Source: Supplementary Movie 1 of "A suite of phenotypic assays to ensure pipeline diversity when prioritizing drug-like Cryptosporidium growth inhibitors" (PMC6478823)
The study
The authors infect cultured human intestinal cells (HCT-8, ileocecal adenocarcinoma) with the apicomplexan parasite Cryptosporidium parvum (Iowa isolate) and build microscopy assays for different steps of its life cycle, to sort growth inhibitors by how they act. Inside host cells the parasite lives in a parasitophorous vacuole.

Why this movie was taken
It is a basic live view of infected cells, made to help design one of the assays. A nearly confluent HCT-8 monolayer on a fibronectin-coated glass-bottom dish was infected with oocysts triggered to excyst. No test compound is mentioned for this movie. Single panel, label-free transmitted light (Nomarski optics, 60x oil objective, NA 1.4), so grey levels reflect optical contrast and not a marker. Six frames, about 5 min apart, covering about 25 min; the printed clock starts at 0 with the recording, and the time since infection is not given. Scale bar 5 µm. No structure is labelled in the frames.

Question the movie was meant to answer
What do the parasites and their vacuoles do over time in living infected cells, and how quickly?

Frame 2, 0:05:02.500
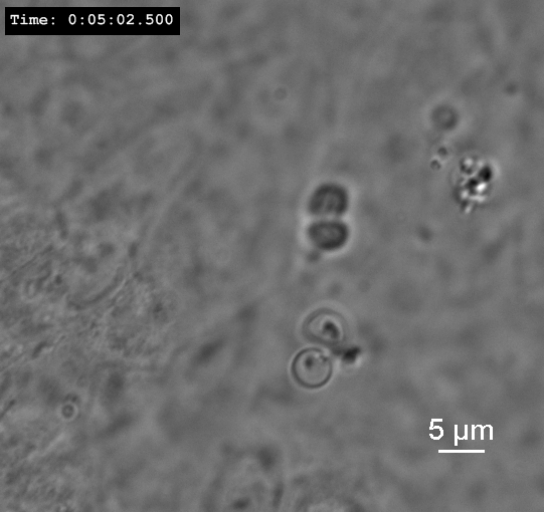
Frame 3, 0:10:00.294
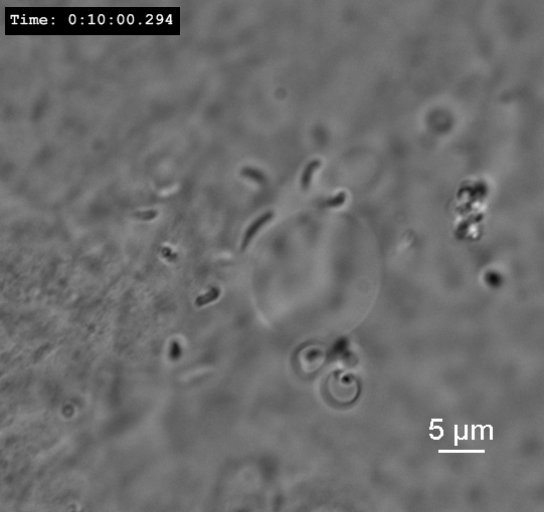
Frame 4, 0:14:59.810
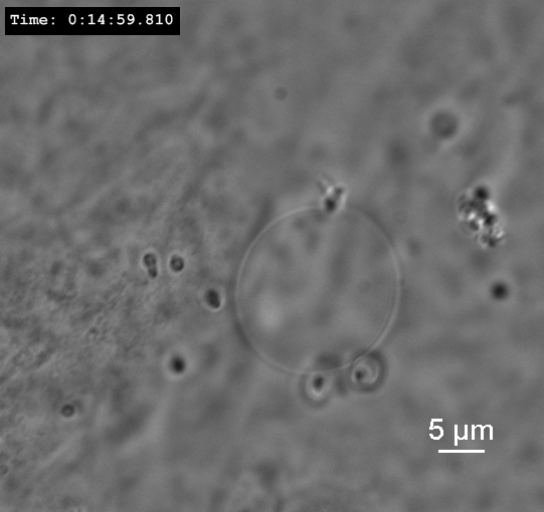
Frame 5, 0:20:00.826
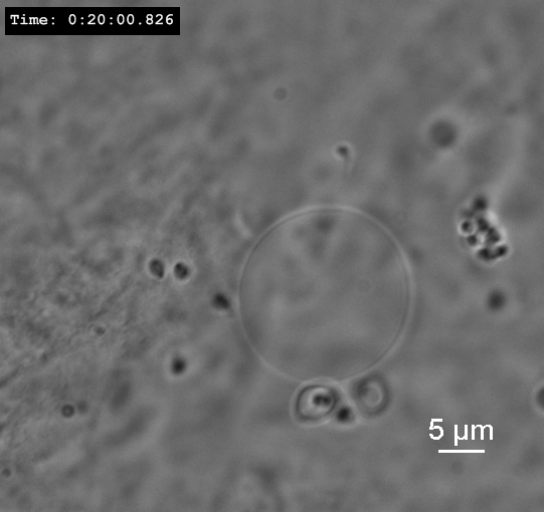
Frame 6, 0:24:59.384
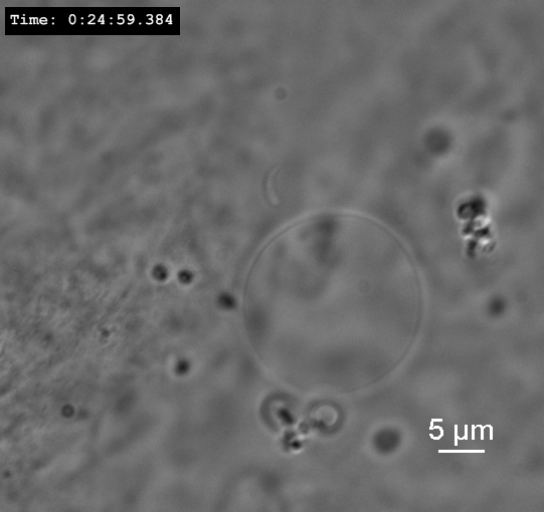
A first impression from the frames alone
A clear, cell-sized blister forms at egress and keeps inflating, ever more slowly, without retracting. Frames: the sphere is absent at 5 min, almost 15 µm across at 10 min, then about 18, 19.6 and 20.7 µm. If spherical, its volume rises more than 2.5-fold in 15 min, with smaller gains each interval. Its lumen is mostly clear and it never shrinks. Knowledge: ordinary actomyosin blebs usually retract within minutes, whereas blisters of injured, swelling cells persist. Inference: egress of two meronts may breach the host barrier and cause oncotic swelling, so merozoite release could cost the host cell its volume control. The alternative is an inflating vacuole or apical membrane. The slowing could reflect rising tension, falling osmotic drive or resealing. The background does not mention it.

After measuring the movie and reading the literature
Clear balloons appear where Cryptosporidium bursts out
In one close-up movie and at 5 of 12 further parasite exits examined in a second movie, a large clear balloon was seen where Cryptosporidium offspring had just left a cultured gut cell, and at 4 of those 5 sites a rounded granular body was there 15 minutes later.

The tests that would settle what this sphere is could not be run: there is no membrane marker, permeability dye, osmotic change, z-stack or uninfected dish. What follows separates sight from inference.

Seen, main movie. A pair of meronts is intact at 5 min. At 10 min both are gone, merozoites are free, and a clear sphere stands beside the site. Its fitted diameter is 14.7, 18.1, 19.7, then 20.7 µm, with shrinking gains; if spherical, volume rises 2.8-fold. This is one sphere, in one focal plane, with a faint first rim, so early growth may be exaggerated.

Seen, DMSO movie. Of 12 vacuole losses chosen by eye, 5 show a clear sphere in the next frame, 1 a doubtful disc, 4 a granular rounded body and 2 nothing. Fifteen minutes on, none of the 5 is still a smooth sphere: 4 hold a granular rounded body and 1 has faded. So the first reader's 'does not retract' reflects a short recording.

Measured. Disc contrast near losses rises from a median 5.8 to 10.7, against 6.0 at retained vacuoles in the same frames and 4.7 in C-1. It rises in 10 of 12 events. Against the reading: it falls in 2, including one clear sphere; only 7 of 12 pass the 95th percentile of retained vacuoles; granular bodies score as high as spheres; and two events are neighbours with overlapping windows. Two DMSO spheres lie 20-30 µm from any obvious loss, and C-1, without clear rupture, still has two discs. The field-wide count failed.

Inferred. A giant host plasma-membrane bleb or swelling triggered by exit is the best account, about 65%. Size against roughly 4 µm vacuoles, and merozoites outside, argue against an inflating vacuole. Water influx, membrane type, causation and cell death are untested. The slowing cannot tell tension from falling osmotic drive or resealing. With 15-min sampling, short blebs could be missed, so 5 of 12 is not a true rate.

Print. The sphere is visible but unmarked in Fig. 4a; the egress text and supplements do not discuss it. The nearest known case is Plasmodium liver-stage exit: actin detachment, blebs as large as the cell, then rounding. Host lysis on Cryptosporidium egress is already assumed. What is left as new is the sighting in this parasite, within a limited open-access search: a new case of a known kind.

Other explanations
1) Inflated vacuole membrane or apical remnant (about 15%): for, it sits at the meront site; against, 14.7-20.7 µm versus roughly 4 µm vacuoles and merozoites outside. Not excluded without a marker. 2) Detached vesicle or bubble (about 8%): against, stays in place and grows for 15 min, and similar bodies follow 5 of 12 losses; no z-stack to exclude it. 3) General illness or light damage in the DMSO dish, egress coincidental (about 12%): for, a deteriorating patch at upper right, two spheres away from obvious losses, 7 of 12 losses without a clear sphere, and two non-rupture discs in C-1; against, retained vacuoles in the same frames score 6.0 versus 10.7. C-1 is drug-treated, infected and a separate dish, not an uninfected control. 4) Focus artefact: cannot create the body; may bias the first diameter.

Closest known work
Nearest: PMC5388802 (opened, passages), Plasmodium berghei liver stage: after vacuole-membrane rupture cortical actin detaches, the host plasma membrane forms large blebs sometimes larger than the cell, then blebbing stops and the cell rounds up. Same: order of exit, large bleb, rounding. Differs: parasites remain inside; membrane and actin were labelled there, not here. Left as new: only the sighting in Cryptosporidium parvum/HCT-8, with merozoites outside, and the growth curve of a single sphere. PMC11323529 (opened, passages): Chlamydia-containing spheres, blebs enlarge and cell detaches; bacteria inside. PMC9015140 (opened, passages): Cryptosporidium live imaging every 30 min; mentions host death or lysis on egress; no blister in passages. PMC11323733 (opened, passages): lysis on egress as a cause of enterocyte loss; an infected cell extruded in 3 min. PMC7262579 (opened, passages): PKG in egress; no blister. PMC3513597 (abstract only): oncosis with volume increase and blebbing.

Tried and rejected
Drift as the source of growth: rejected. Automatic vacuole tracking: many losses were tracking failures, so losses were curated by eye. Field-wide automatic sphere count failed, saturating at 40 per frame in both movies; no field-wide count is claimed. Counting 6 of 12 smooth spheres, as in my first draft: reduced to 5 plus 1 doubtful after the enlarged view. 'Keeps inflating without retracting' as a general property: contradicted, 0 of 5 DMSO spheres is still a smooth sphere 15 min later.

